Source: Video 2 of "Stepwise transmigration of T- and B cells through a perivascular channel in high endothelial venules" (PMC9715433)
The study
The authors use intravital confocal microscopy of the popliteal lymph node in anaesthetised mice to follow T and B cells at the HEV wall, which consists of endothelial cells and an outer sheath of fibroblastic reticular cells (FRCs). The narrow space between these layers is the perivascular channel (PVC).

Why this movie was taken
It compares wild-type hosts (left panel) with GlcNAc6ST-1 knockout hosts (right). This enzyme helps make PNAd, the main L-selectin ligands; the knockout is known to have low PNAd on the abluminal side of HEVs. Transferred DsRed T cells are red (pink/magenta in the frames), transferred GFP B cells bright green, the HEV lumen dim green (FITC-dextran), and ER-TR7 antibody, marking FRCs, blue. Text below the panels names the cell's location. Stacks were taken every 1 min. Each panel has its own clock in minutes; the first and last frames show different fields, so the movie probably joins several clips (unsure). No scale bar is given.

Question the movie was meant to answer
Does lack of GlcNAc6ST-1 in the host affect how T and B cells cross the FRC layer, and if so, how?

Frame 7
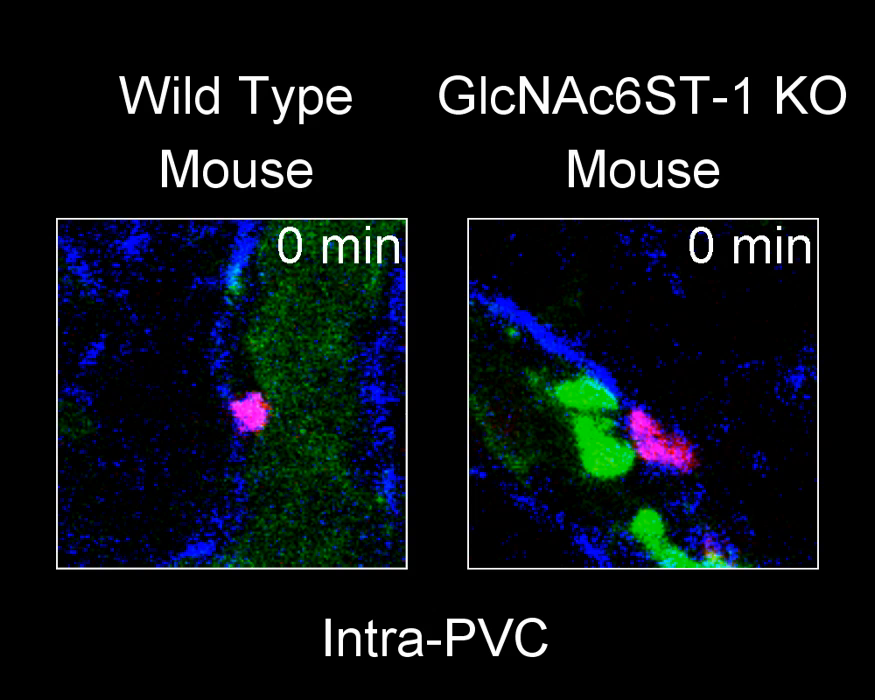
The high endothelial venule is the lymph node's entry gate. Blood lymphocytes roll on PNAd through L-selectin, are arrested by chemokine-activated integrins and squeeze between tall endothelial cells. They then reach the perivascular channel and must find a way through the sheath of fibroblastic reticular cells (FRCs) to the parenchyma. GlcNAc6ST-1 sulfates the glycans that L-selectin recognises, and its loss is known to deplete PNAd mainly on the abluminal side. The comparison therefore asks whether ligand facing the channel influences that last crossing. Because the host carries the mutation, any difference should originate in the venule's environment rather than in the transferred cells.

At time zero the caption places the tracked cell in the channel. In the wild type, a compact T cell sits against the ER-TR7-marked sheath, beside the dextran-filled lumen; the endothelium itself is unlabelled. In the knockout, a longer T cell lies in line with the sheath, where ER-TR7 becomes faint, next to B cells inside the vessel boundary. Another B cell, rounded at one end and drawn out at the other, lies near the opposite wall. Elongation would fit crawling or squeezing, but one frame cannot show movement. Lymphocytes have evidently entered the wall in both hosts, so the knockout still permits some entry.

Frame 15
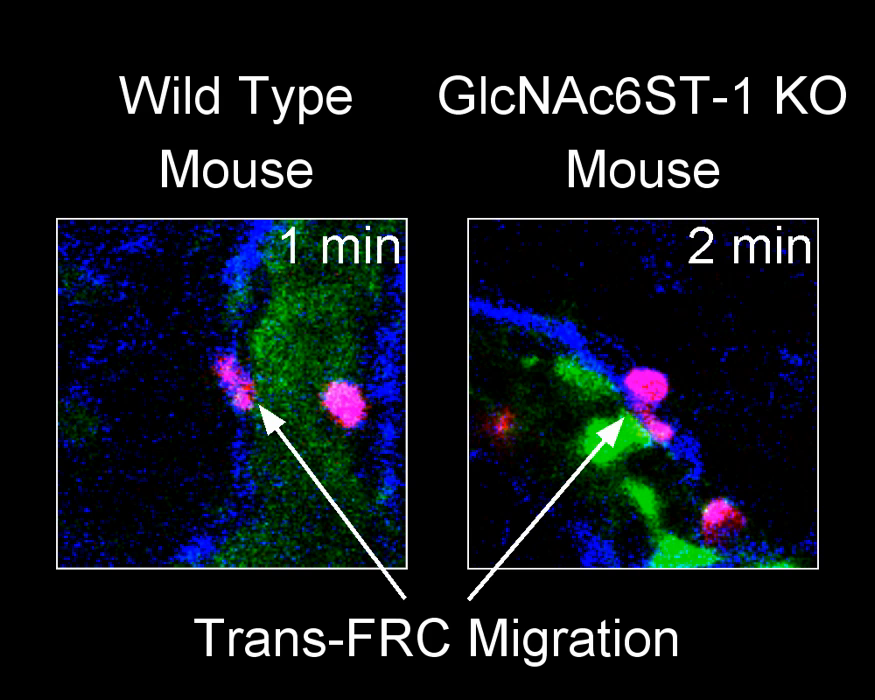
Both tracked T cells are now crossing the FRC sheath, so abluminal ligand loss does not prevent this knockout T cell from starting the step. The wild-type cell has stretched from a compact shape into a narrow one lying across the ER-TR7 line within a minute. The knockout cell shows the sequence better: at 1 min a small lobe protrudes through the sheath, and by 2 min the outer lobe is large and round, joined by a thin waist to a shrinking remnant. Its bulk has thus passed through a narrow opening, near where ER-TR7 looked faint. Probably actin pushes the front through and myosin contraction then squeezes the nucleus and rear after it; neither is labelled.

The wild-type clock holds at 1 min while the knockout reaches 2, suggesting the clips are matched by stage. The knockout crossing may be slower, but one cell per host, sampled each minute, cannot establish that. The neighbouring knockout B cells change shape but remain inside the sheath.

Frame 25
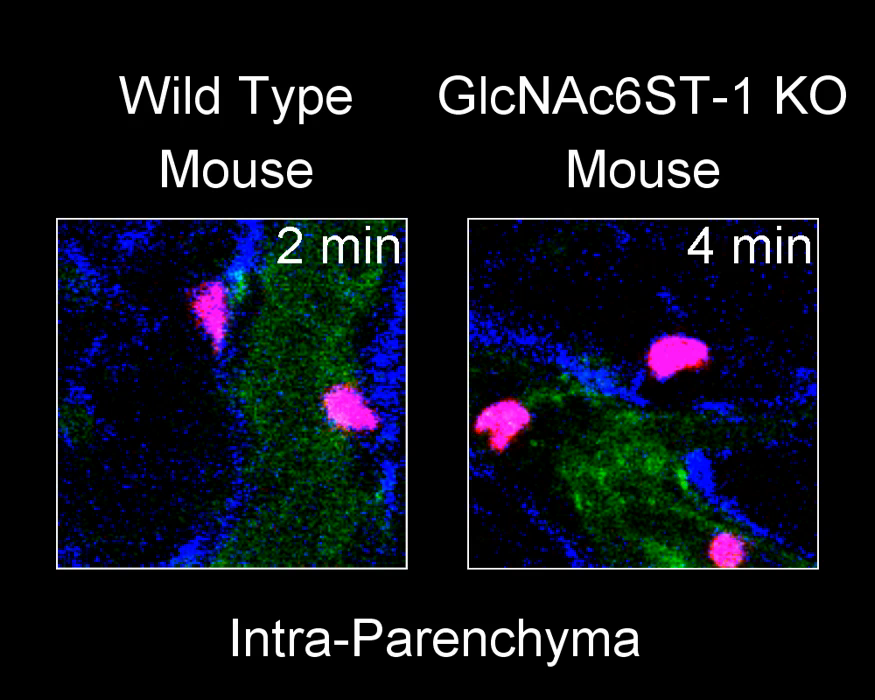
Both T cells have now completed the crossing and entered the parenchyma, so the knockout venule permits this exit, although this cell took longer over it. The wild-type cell is clear of the ER-TR7 sheath by 2 min. Within a minute it has advanced about two cell diameters along the sheath's outer face, with a broad end ahead and a tapered tail toward its crossing site, the polarised shape of a crawling lymphocyte. The knockout cell has drawn its rear through by 3 min but still sits as a compact body against the sheath. Only at 4 min is it separated and elongated.

The movie scores the crossing as 1 min versus 3 min, supporting the slower passage suspected earlier, though still from one cell per host. Scarce abluminal PNAd might weaken L-selectin engagement or signalling that helps the cell through; a tighter gap or cell-to-cell variation could also explain it. The knockout B cells vanish as the sheath's outline changes too, probably a focal shift, so their disappearance does not show exit.

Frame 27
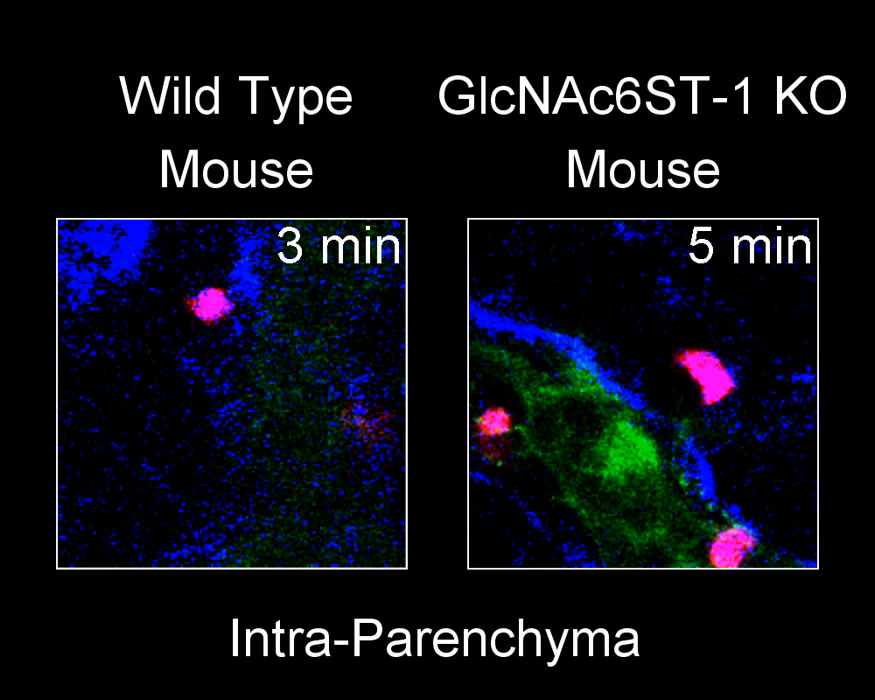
Both T cells remain in the parenchyma, so each crossing has held for another minute. The knockout T cell is motile once outside: it has shifted by less than its own length along the sheath's outer face and turned, with its body now curved. Its slow passage therefore probably reflects a hindrance at the wall rather than a general inability to crawl, as expected for a normal donor cell in a mutant host.

The wild-type T cell has hardly moved and looks rounded without its tail. It may have paused or retracted its rear, but the dextran and a second T cell fade together here, so the optical plane probably shifted and may be cutting only part of the cell.

In the knockout, a bright body, probably a B cell, reappears inside the vessel boundary, consistent with the earlier losses being focal.

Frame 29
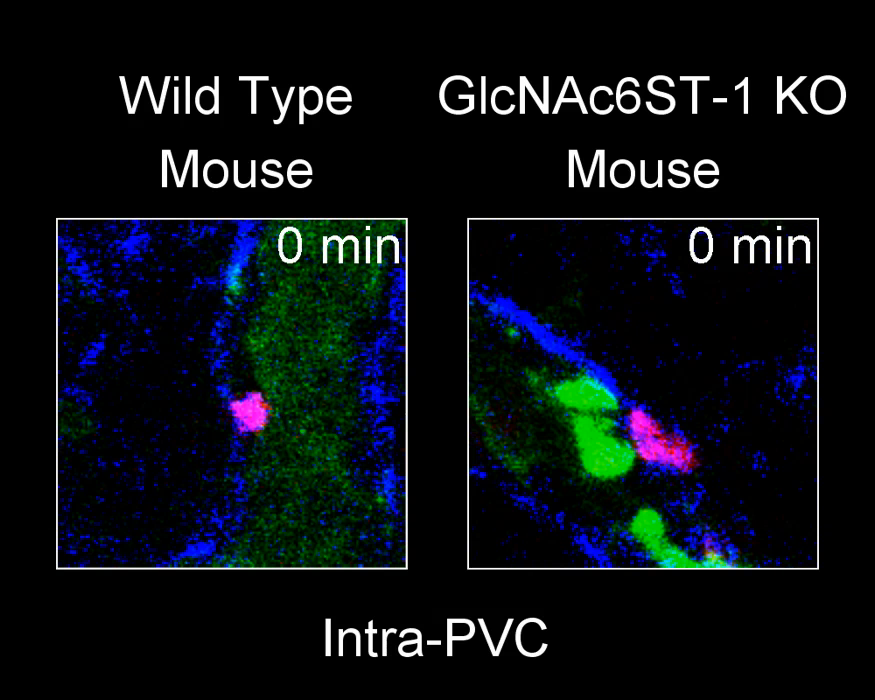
The T cells have not gone back into the channel: both clocks return to 0 min and the same starting scene reappears, so this is a replay of the same crossings, not new events or a second pair of cells. The evidence is therefore still one T cell per host.

Seeing start and end together does help with the route. The knockout T cell begins stretched along the wall, beside B cells, about where the ER-TR7 sheath looks broken at 5 min, once the cell has moved outside. It probably left through or near an existing discontinuity between FRCs, although a focal shift could also make the sheath look interrupted. Because this cell already lies in line with the sheath, its true entry into the gap is hard to time, which adds uncertainty to the 1 min versus 3 min comparison. The wild-type cell starts compact, between the dextran-filled lumen and a thin, continuous-looking sheath.

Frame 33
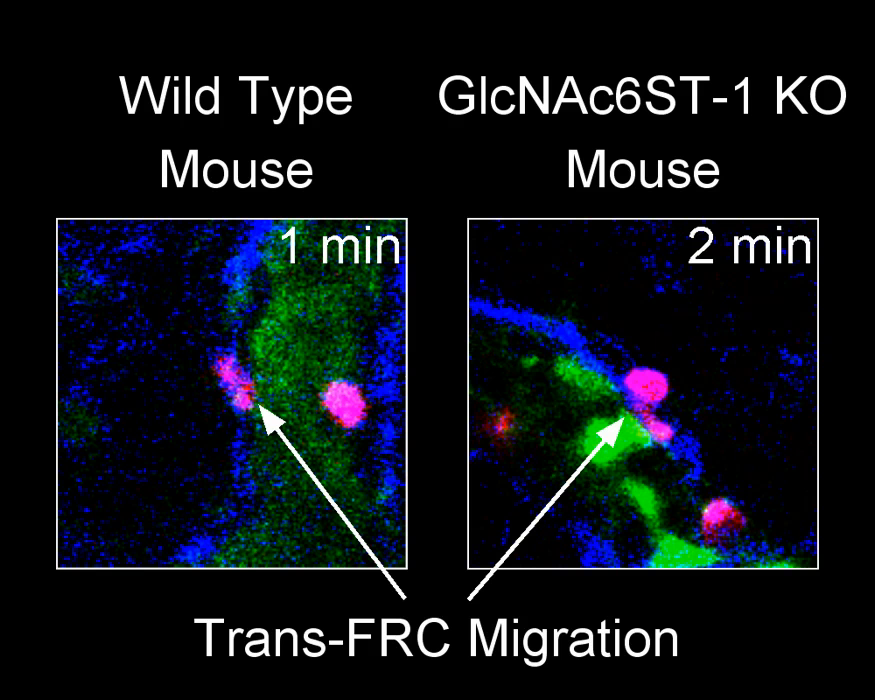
The replay returns to the same two T cells mid-crossing, adding no new cells but showing the knockout exit site better. By 2 min the knockout T cell has shifted most of its body into a round outer lobe, with a thin waist and small remnant still at the sheath. ER-TR7 now lies on both sides of this waist, which favours a narrow local opening between FRCs over a broad loss of sheath. The hourglass shape fits a deformable cell squeezing its nucleus through a tight gap, though the nucleus is unlabelled.

The adjacent B cell, rounded at 0 and 1 min, now has a pointed side directed at the same site. It may be probing the opening the T cell is using, but it does not cross here, and the upper B cell's dimming suggests some focal change.

The wild-type T cell again stretches across the sheath within 1 min. Other T cells appear in both panels, but without visible paths, so they cannot be counted as crossings.

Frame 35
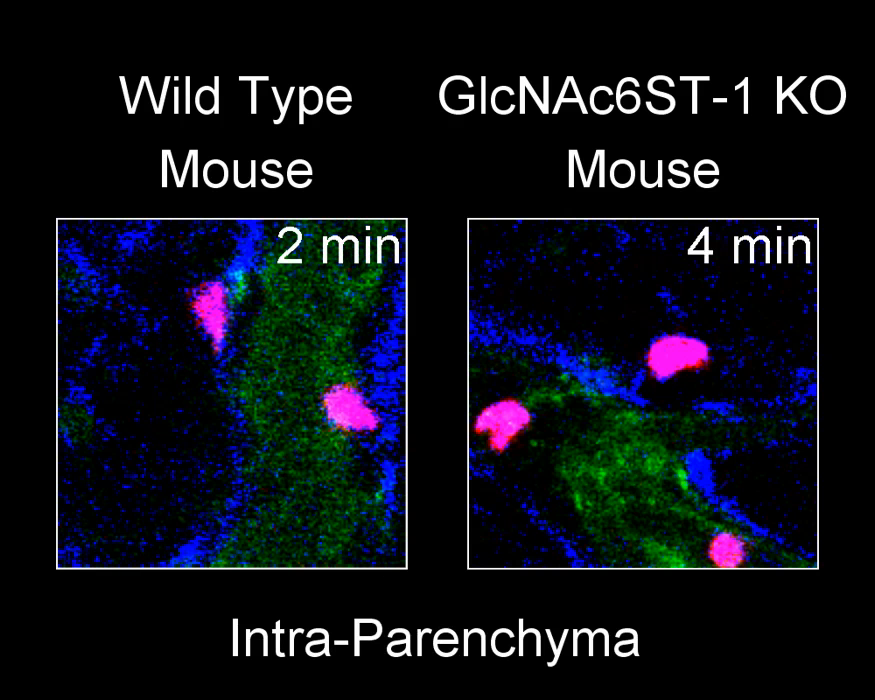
Both T cells finish crossing in this second pass, which helps show where the knockout cell's extra time goes. By 2 min most of its body was already outside. Over the next minute the waist and inner remnant disappeared as the rear came through, yet at 3 min the cell was still rounded against the sheath. Only by 4 min had it left and taken on a curved, elongated shape. Part of its "3 min" is therefore rear retraction and detachment rather than opening a path. The wild-type T cell, in contrast, goes from straddling the sheath to crawling along its outer face, broad front and tapered rear, within one minute.

Weaker adhesion alone would not obviously explain this lingering. Reduced L-selectin signalling to the motility machinery, or a tight gap, could, but neither is measured.

At 3 min the knockout B cell still points toward the exit site without crossing. Its later loss, and the wider ER-TR7 gap, coincide with a change in focal plane, so neither shows B cell exit or FRC damage.

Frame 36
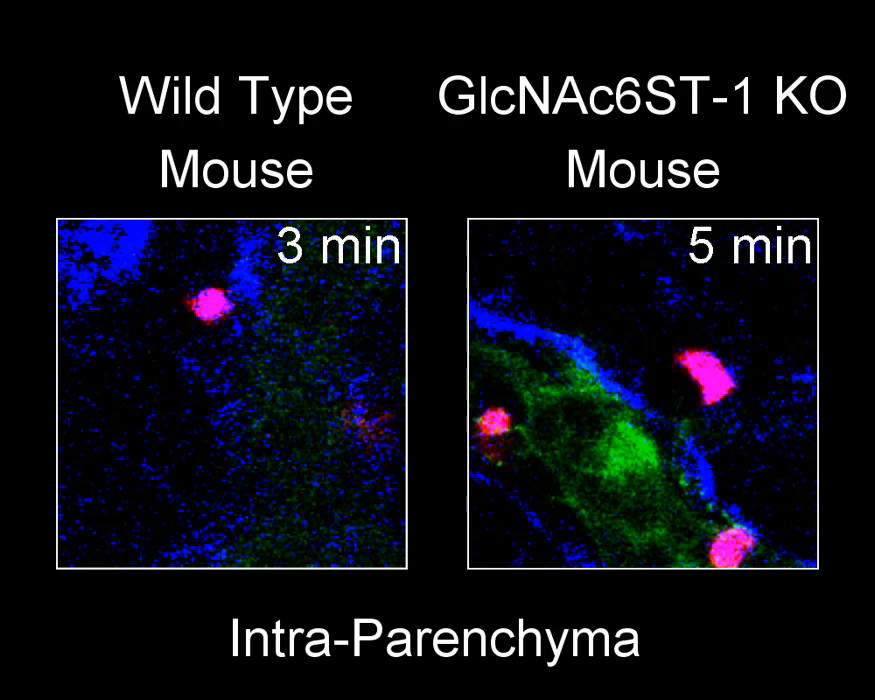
The replay ends with both T cells still in the parenchyma, so neither crossing has reversed. The knockout T cell shifts by less than its own length in a minute, turning and bending as it travels roughly along the outer face of the sheath. In other work, naive T cells in lymph nodes crawl along the FRC network in an apparently random pattern, their motility stimulated partly by CCL21 and CCL19 acting on CCR7 (PMC4755752). This cell may be starting to do that, but one step cannot show it.

The wild-type T cell has lost its tail and stays where its broad end was, after advancing about two cell diameters along the sheath in the minute before. It may have paused, but a focal shift may also hide part of the cell.

In the knockout lumen, the soft-edged bright body could be pooled dextran as well as a B cell. No B cell crossing has been shown in either host, so the movie supports slower exit only for one T cell.

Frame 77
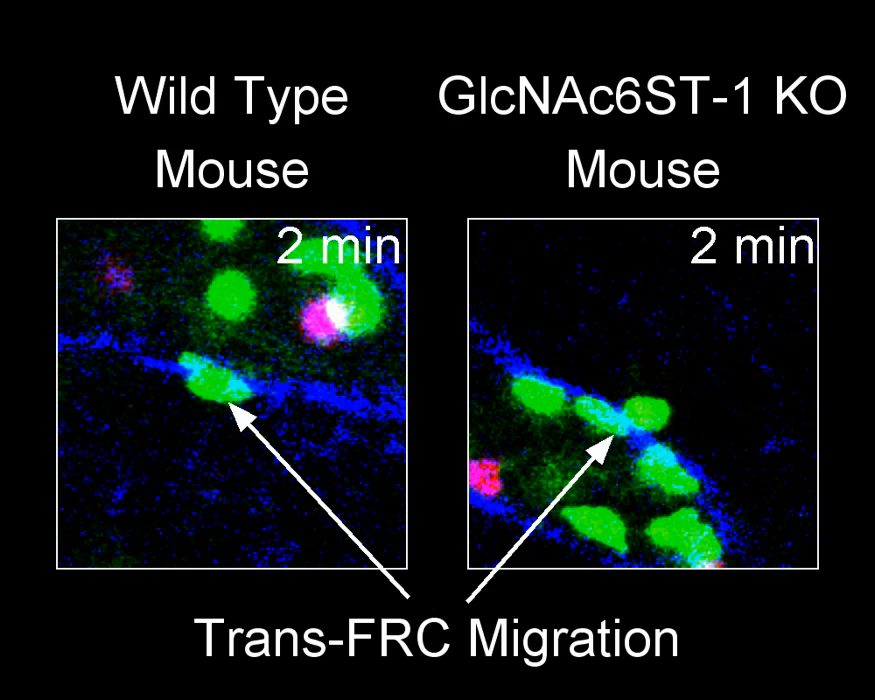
The movie now shows one B cell per host crossing the FRC sheath from start to finish, and the knockout host's B cell spends far longer in the crossing. At 0 min both are still in the channel. The wild-type B cell lies along the inner face, has about a fifth of its body beyond the ER-TR7 line at 1 min and about three quarters at 2 min, and is outside at 3 min. The knockout B cell pushes a small round lobe through at 1 min and becomes an hourglass by 2 min. Nothing lay outside that site at 0 min, which favours one squeezing cell over two touching ones. It is still half through at 4 min, tethered by a narrow rear through 7 min, and clear only at 9 min. The movie scores 2 min versus 7 min, a wider difference than for the T cells.

The clip then replays, and the clocks again read 2 min in both hosts. Low abluminal PNAd might reduce L-selectin signals that help the cell through, but a tighter gap or variation between cells remains possible. Several other B cells line the inner face of the knockout sheath. They could be waiting in the perivascular channel if exit is slow, but a backlog cannot be separated from heavy recent entry.

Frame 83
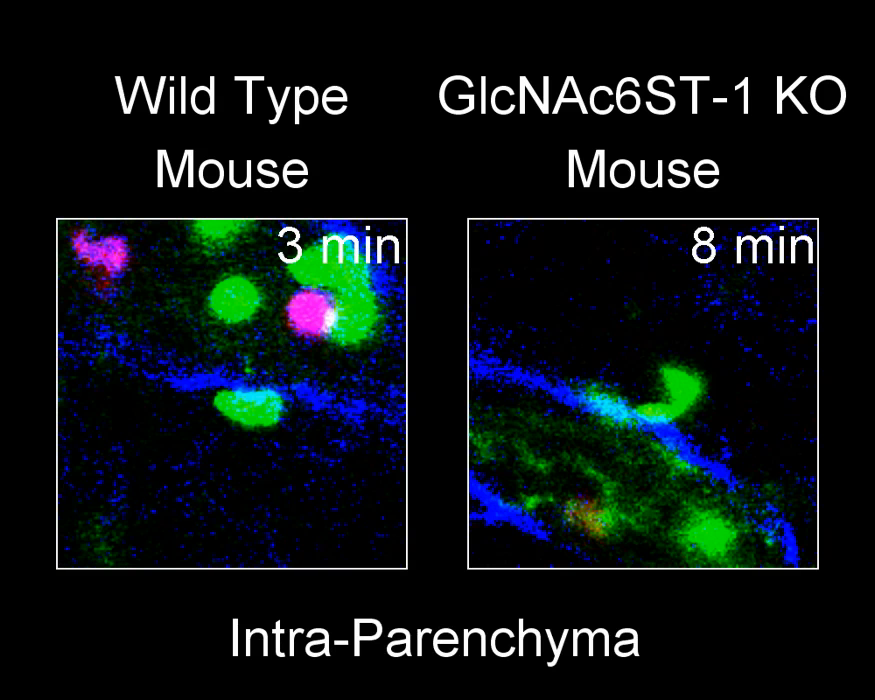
The replay of the B cell clip adds no new crossing, but it shows where the knockout B cell loses its time. The wild-type B cell straddles ER-TR7 at 2 min and lies wholly against the outer face by 3 min. The knockout cell stays roughly half inside and half outside from 2 to 4 min, so it stalls with its waist in the gap, not while opening it. By 5 min about two thirds lies outside, yet a narrow rear holds it at the sheath through 7 min. At 8 min, though scored as parenchymal, its curved body still has a thin tail reaching the sheath, so rear release may be incomplete. The continuous taper from 5 min fits one squeezing cell.

The delayed rear recalls the knockout T cell. The stalled waist could mean a nucleus caught in a tight gap or weak contraction behind it, but neither is labelled. Another B-cell signal creeps along the sheath toward the same site, perhaps to reuse it. The focal plane shifts from 4 to 5 min, dimming other B cells and probably part of the outer lobe, so fading cells are not counted as exits and the fractions are approximate.

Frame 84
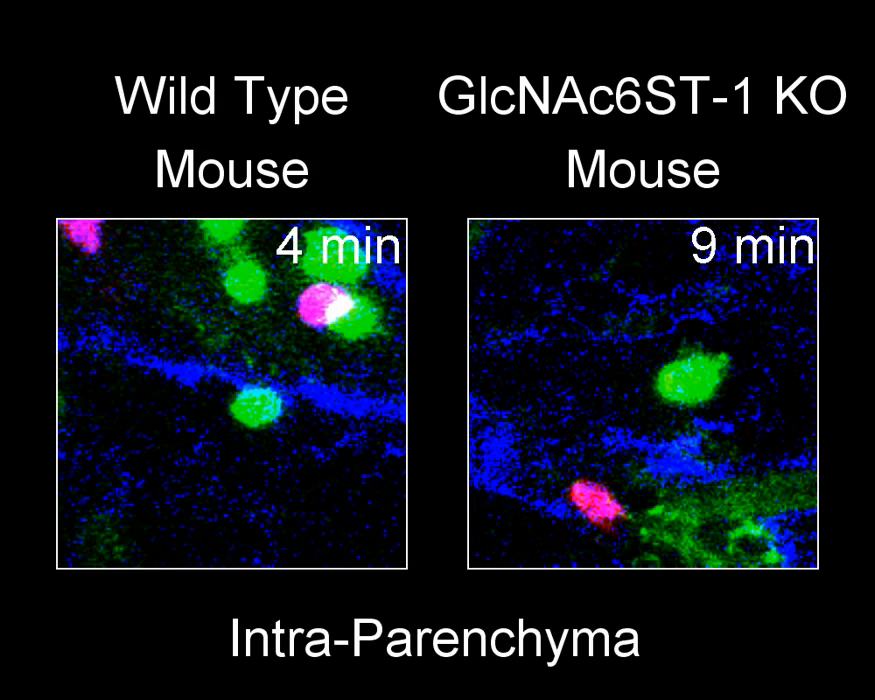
The replay ends with the knockout B cell probably released at its rear and free of the FRC sheath, which resolves the incomplete detachment at 8 min. By 9 min its thin tail is gone, a clear gap separates it from the ER-TR7 signal, and its body is compact with a small protrusion pointing away from the vessel. Retraction of the tail into the cell body, probably by myosin contraction, would explain this change. However, ER-TR7 has turned patchy and a T cell near the vessel has sharpened, so the focal plane has shifted and may exaggerate the separation. The second B cell at the exit site is lost in the same shift, so it cannot be counted as following.

The wild-type B cell rounds up and barely moves, still touching the sheath's outer face. Quick passage therefore does not mean quick departure here, and the knockout cell's delay lies in drawing its body and rear through the sheath, not in moving off afterwards.

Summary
Lymphocytes enter the node through the high endothelial venule, pause in the perivascular channel, then squeeze through the FRC sheath into the parenchyma. The T cell clips, played twice, begin in the channel at 0 min. The wild-type T cell stretches across ER-TR7 at 1 min and by 2 min is outside, about two cell diameters along the sheath. The knockout T cell pushes a lobe through at 1 min, forms an hourglass with most of its body outside by 2 min, draws its rear out by 3 min and is free only at 4 min. It then turns and moves, so it is not generally immobile.

The B cell clips, also played twice, again begin in the channel at 0 min. The wild-type cell starts through at 1 min, straddles the sheath at 2 min, is outside at 3 min and rounds up against it at 4 min. The knockout B cell puts a small lobe out at 1 min, stays about half through from 2 to 4 min, is mostly outside by 5 min, tethered through 7 min, scored parenchymal at 8 min with a tail still at the sheath, and apparently free at 9 min. Actin-driven protrusion and myosin-driven rear contraction probably power these passages, but neither is labelled.

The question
The movie answers this partly. Knockout T and B cells still cross, but the examples cross more slowly, and their rears release late. The movie scores 1 versus 3 min for the T cells and 2 versus 7 min for the B cells, with both crossings seen from the channel to the parenchyma. With one stack a minute, the B cell difference is secure for these two cells: about 1–3 min in the wild type against at least 6 min in the knockout. The T cell difference is weaker, because the knockout T cell's body is already outside in the last frame counted as crossing.

This fits abluminal PNAd helping lymphocytes through the sheath. However, there is one tracked cell per type and host, with focal shifts, and PNAd, L-selectin and gap size are not shown. The movie cannot establish a population effect or mechanism.

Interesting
1. Finishing the passage may be the slow step. Both knockout cells get a lobe out within a minute, then keep a waist or tail, perhaps from nuclear squeezing or poor contraction. The waist itself is not peculiar to the knockout: B cells in the paper's companion movie of shared exit sites, not described as knockout, also narrow at the sheath. What may differ is how long it lasts. Moderately sure of the shape, unsure of the cause. Test: image labelled nuclei and myosin at faster intervals, with L-selectin blockade in wild-type hosts.

2. Exit sites may be shared. Knockout B cells point or creep toward openings used by another cell, and the T cell leaves near an ER-TR7 gap. No second crossing is seen here, but the companion movies label T and B cells using the same FRC sites in turn, and lymphocytes are known to follow each other through endothelial "exit ramps" (PMC8487881). Low confidence for the knockout. Test: map many exits over hours against three-dimensional FRC gaps in both hosts.

3. A wild-type T cell and B cell inside the vessel boundary keep overlapping from 1 to 4 min. They may be in contact, or crowded at a shared entry pocket; overlap in depth is also possible. Low confidence. Test: high-resolution z-stacks with labelled endothelium, comparing contact times with chance.

